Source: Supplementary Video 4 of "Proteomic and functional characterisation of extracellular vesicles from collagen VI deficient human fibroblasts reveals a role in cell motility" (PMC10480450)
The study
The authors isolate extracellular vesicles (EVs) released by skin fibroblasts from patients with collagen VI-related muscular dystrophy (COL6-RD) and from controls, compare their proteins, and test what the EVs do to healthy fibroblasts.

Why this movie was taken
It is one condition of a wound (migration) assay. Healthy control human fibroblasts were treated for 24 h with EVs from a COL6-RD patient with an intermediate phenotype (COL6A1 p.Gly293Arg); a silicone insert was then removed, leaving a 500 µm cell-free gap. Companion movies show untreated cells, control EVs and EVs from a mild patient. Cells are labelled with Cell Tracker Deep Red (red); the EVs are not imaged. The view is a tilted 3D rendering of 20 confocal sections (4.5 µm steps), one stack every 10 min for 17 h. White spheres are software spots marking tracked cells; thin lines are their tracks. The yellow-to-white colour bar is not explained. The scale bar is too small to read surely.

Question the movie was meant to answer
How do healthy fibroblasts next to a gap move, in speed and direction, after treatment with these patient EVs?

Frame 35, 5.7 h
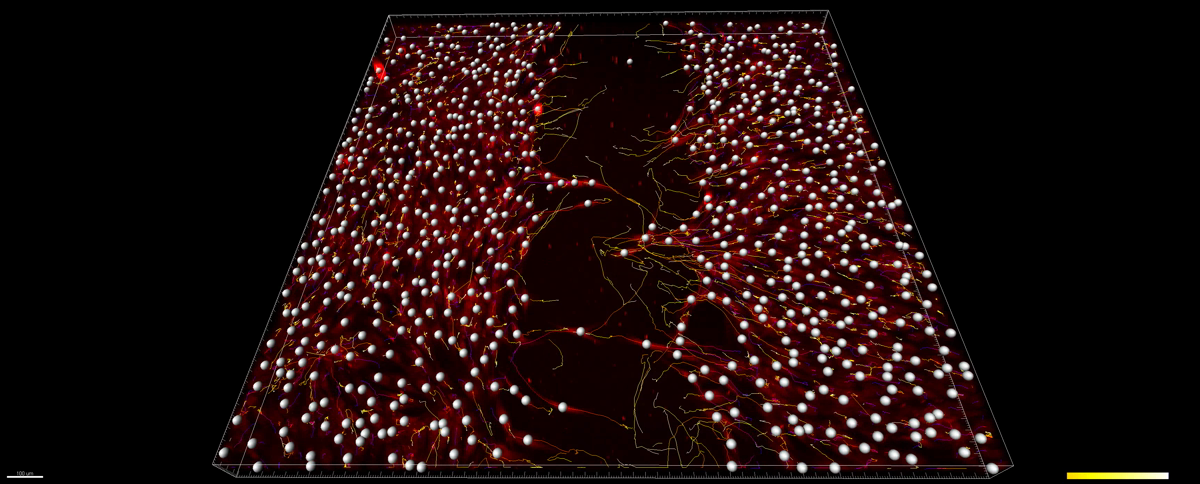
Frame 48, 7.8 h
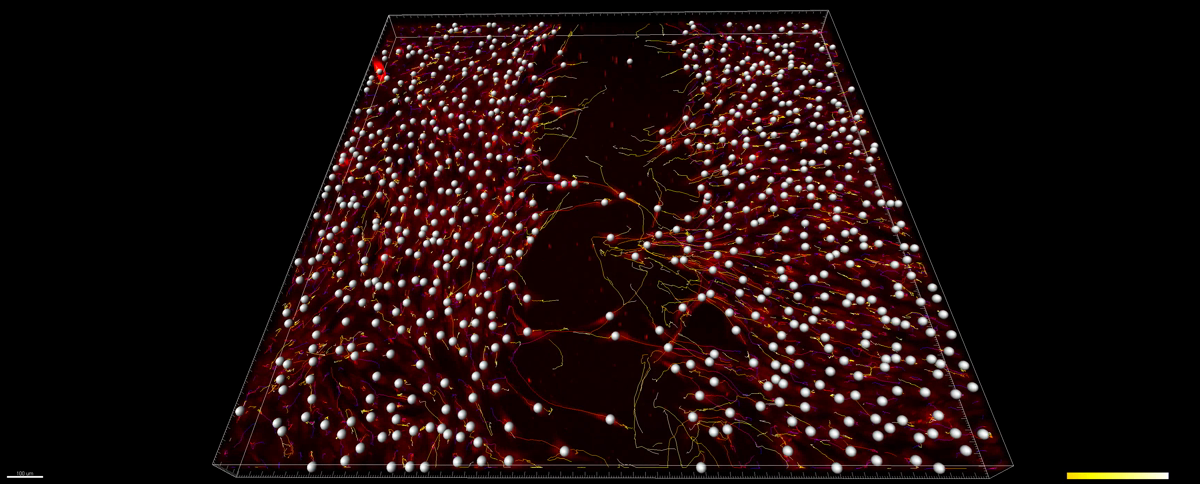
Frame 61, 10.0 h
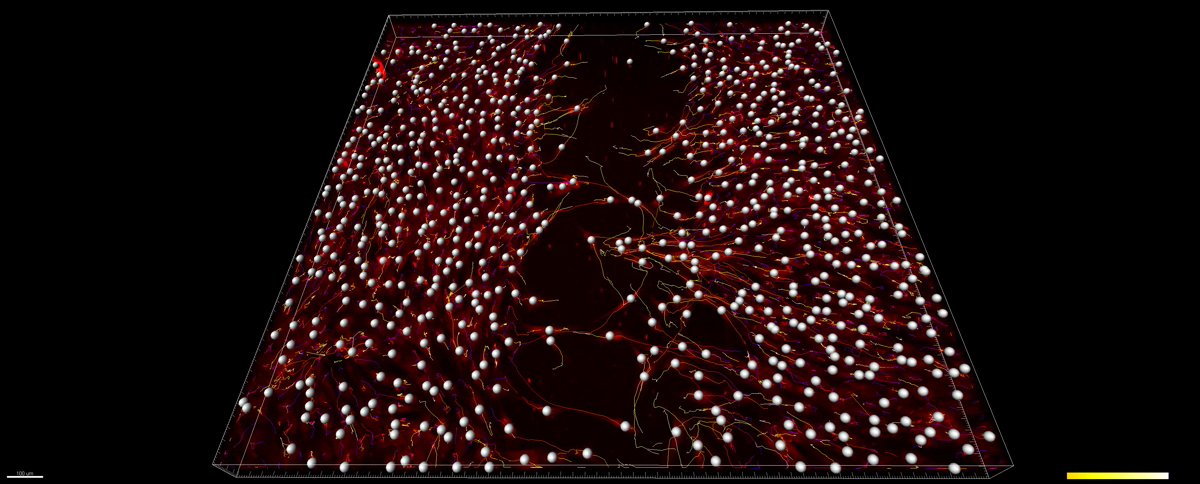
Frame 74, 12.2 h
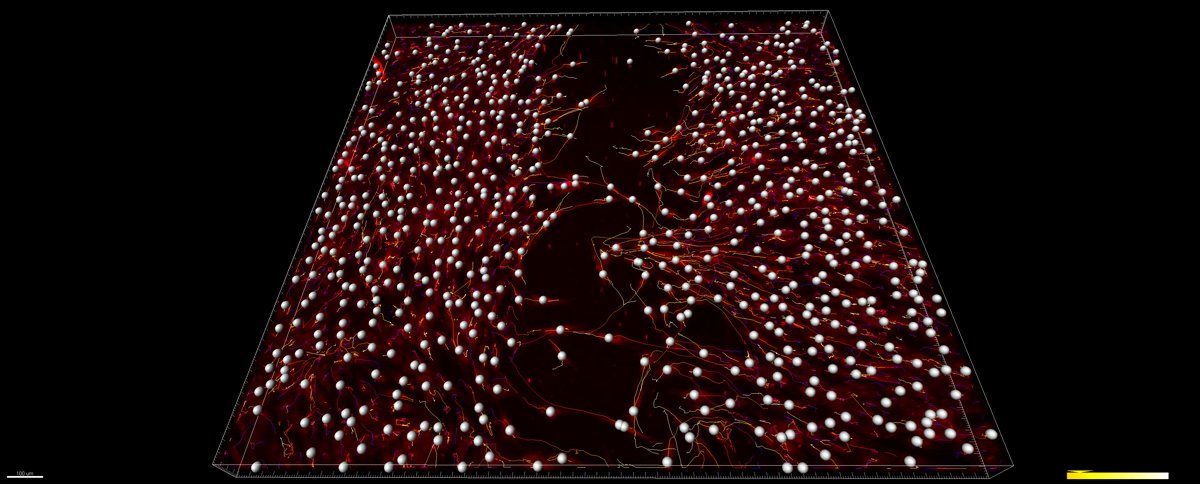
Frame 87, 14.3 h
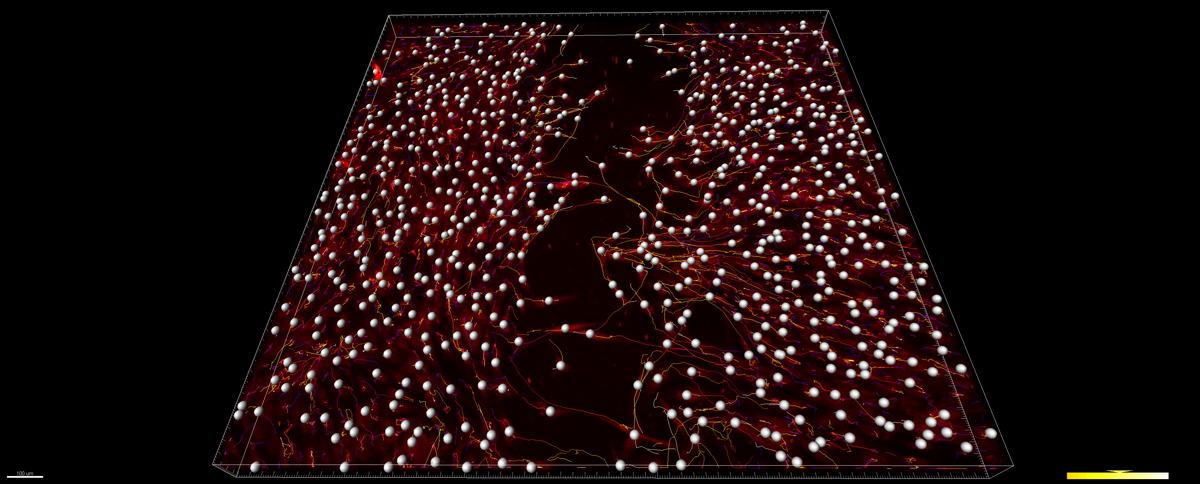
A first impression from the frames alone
A small cell-lined pocket stays open for about 11 h after being nearly enclosed. Seen: the pocket begins as an empty notch in the margin, is nearly enclosed by about 5.7 h and remains unfilled at 17.0 h, although much wider distances are crossed elsewhere. Bordering cells run along its rim and late spots sit beside it without entering. Inference: cells stretched tangentially around a concave rim may have no polarity axis into the hole, or the surface may adhere poorly, perhaps after cells or matrix were torn off with the insert. A rim that blocks entry would be an unexpected failure mode for a sheet with weak cell-cell junctions.

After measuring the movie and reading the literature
A cell-ringed pocket sits on an odd patch
In one film, skin cells spreading into an empty strip ring a hole about one cell-length wide and leave it empty and unshrunk for 12 hours; it overlaps a round dim patch already there in the first frame, and other unfilled margin spots occur in every companion film, so a flaw in the dish or ordinary patchy filling explains it better than a rim that blocks entry.

What is untested comes first: nothing in the film marks the surface, matrix, actin or polarity, and there is one such pocket. Its cause is therefore inferred throughout.

As healthy fibroblasts leave the right-hand margin after treatment with patient vesicles, two groups advance on either side of a small notch and meet in front of it. The notch becomes a closed, cell-lined pocket at 5.0 h and is still empty at 17.0 h. On a flattened view scaled on the nominal 500 µm gap it covers about 10,400 µm2 on closing, 13,700 at its largest and 10,600 at the end. No tracked nucleus comes within 40 µm of its centre in any of 103 frames; one reaches 41 µm and withdraws. Rim cells move mostly along the rim, with net inward motion near zero. The first reader's observation stands.

The still frames hid something about the floor. The gap's faint red haze contains a round, immobile dim disc about 220 µm across, already there in the first frame, and the pocket lies in its right part. None of three companion movies has one this large. This favours the reader's second suggestion, a flawed or soiled surface, but it is one overlap, noticed afterwards. Cells cross the disc's left half, so it is not simply non-adhesive. A shadow is not excluded either: cells in it are dimmer than the same cells outside (11 of 11 tracks, median 0.88), less than a pure shadow should give, and 1 of 11 control placements was as low.

How unusual is it? Margin spots that stay uncovered for 17 h occur in all four movies: 9, 6, 9 and 13 of 128 positions for this movie, untreated, control EV and mild EV. That speaks for ordinary patchy filling. Closed pockets lasting about 10 h were found in one of three companions, untreated cells, but both of those shrank by about half, whereas this one did not. Two against one cannot settle it, and with one field per condition no vesicle effect can be claimed.

The paper plots speed and straightness only, says patient-vesicle cells wander and sometimes turn back, and expects open wound before 24 h. Epithelial sheets are known to ring 150-200 µm non-adhesive holes without filling them; fibroblasts at 3D wound edges travel tangentially; concave epithelial edges advance faster, which counts against a geometric block.

I hold a local surface or debris irregularity plus patchy filling at about 50%, patchy filling alone at 33%, a self-blocking rim at 13%. Staining the pocket floor and making equal holes on uniform coating would decide.

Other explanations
1. Ordinary patchy filling, with the disc a coincidence (about 33%). For: uncovered margin spots in 4 of 4 movies (9, 6, 9 and 13 of 128); closed pockets in untreated cells; wounds need about 24 h to close. Against: both closed untreated pockets shrink by about half, this one does not; 2 against 1 is too few to decide. 
2. A concave rim of tangential cells itself blocks entry (about 13%). For: mainly tangential rim motion, near-zero net inward motion, no shrinkage. Against: cells skirting a bad patch would move the same way; cells pass through the rim rather than forming a fixed one; 2 of 2 closed untreated pockets shrink although ringed too; convex tissue fronts, not concave ones, are the slow ones in epithelia. The needed test (rim ablation, or equal holes on uniform coating) cannot be run on the movie. 
3. Specific effect of intermediate-patient EVs (about 4%). For: the non-shrinking pocket is only in this movie. Against: one field per condition; uncovered margin counts do not single out this movie. 
4. Rendering, missed spots or bleaching: rejected as the cause of emptiness, because raw signal is empty while neighbours stay visible.

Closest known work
Nearest: PMC4309897 (opened at matched passages): keratinocyte sheets always close 100 µm non-adhesive holes, close 150 µm holes in about 20% of cases, and barely advance into 200 µm ones; it cites work on monolayers that ring but never invade non-adherent islands. Same: a cell-ringed hole left open. Differs: epithelium, patterned and known surface. Left as new: only an unplanned example in a fibroblast insert assay, with unknown surface. 
PMC4799373 (opened at matched passages): fibroblasts at a gap edge in 3D collagen microtissues move tangentially, and the gap closes after fibronectin is laid down. Same: tangential rim fibroblasts. Differs: 3D, closes. 
PMC4510701 (opened at matched passages): in epithelia, edge speed depends on curvature, and concave tissue edges advance faster. It counts against concavity alone blocking entry. Differs: epithelium on fibronectin. 
Seen in search only: PMC12527913, PMC13469578, PMC5739469.

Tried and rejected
- My first statement that 2 of 3 companion movies repeat it: a check shows the control-EV pocket is not closed for most of the film, so this is now 1 of 3 for closed pockets. 
- Empty-circle comparison with random points near the margin: the sampled area included open gap, so it is not a valid null. Replaced by fixed positions along the first-frame margin. 
- Automated count of enclosed dark areas: picks up faint sheet interior, mainly in control EV; used only where checked by eye and by hourly area. 
- Sheet brightness strip beside the disc: too variable to decide. 
- First within-track brightness test found no tracks; looser criteria found 11. 
- Small dark spot in the mild-EV gap as a second avoidance test: not reached by cells. 
- Axis ticks for absolute scale: unlabelled.

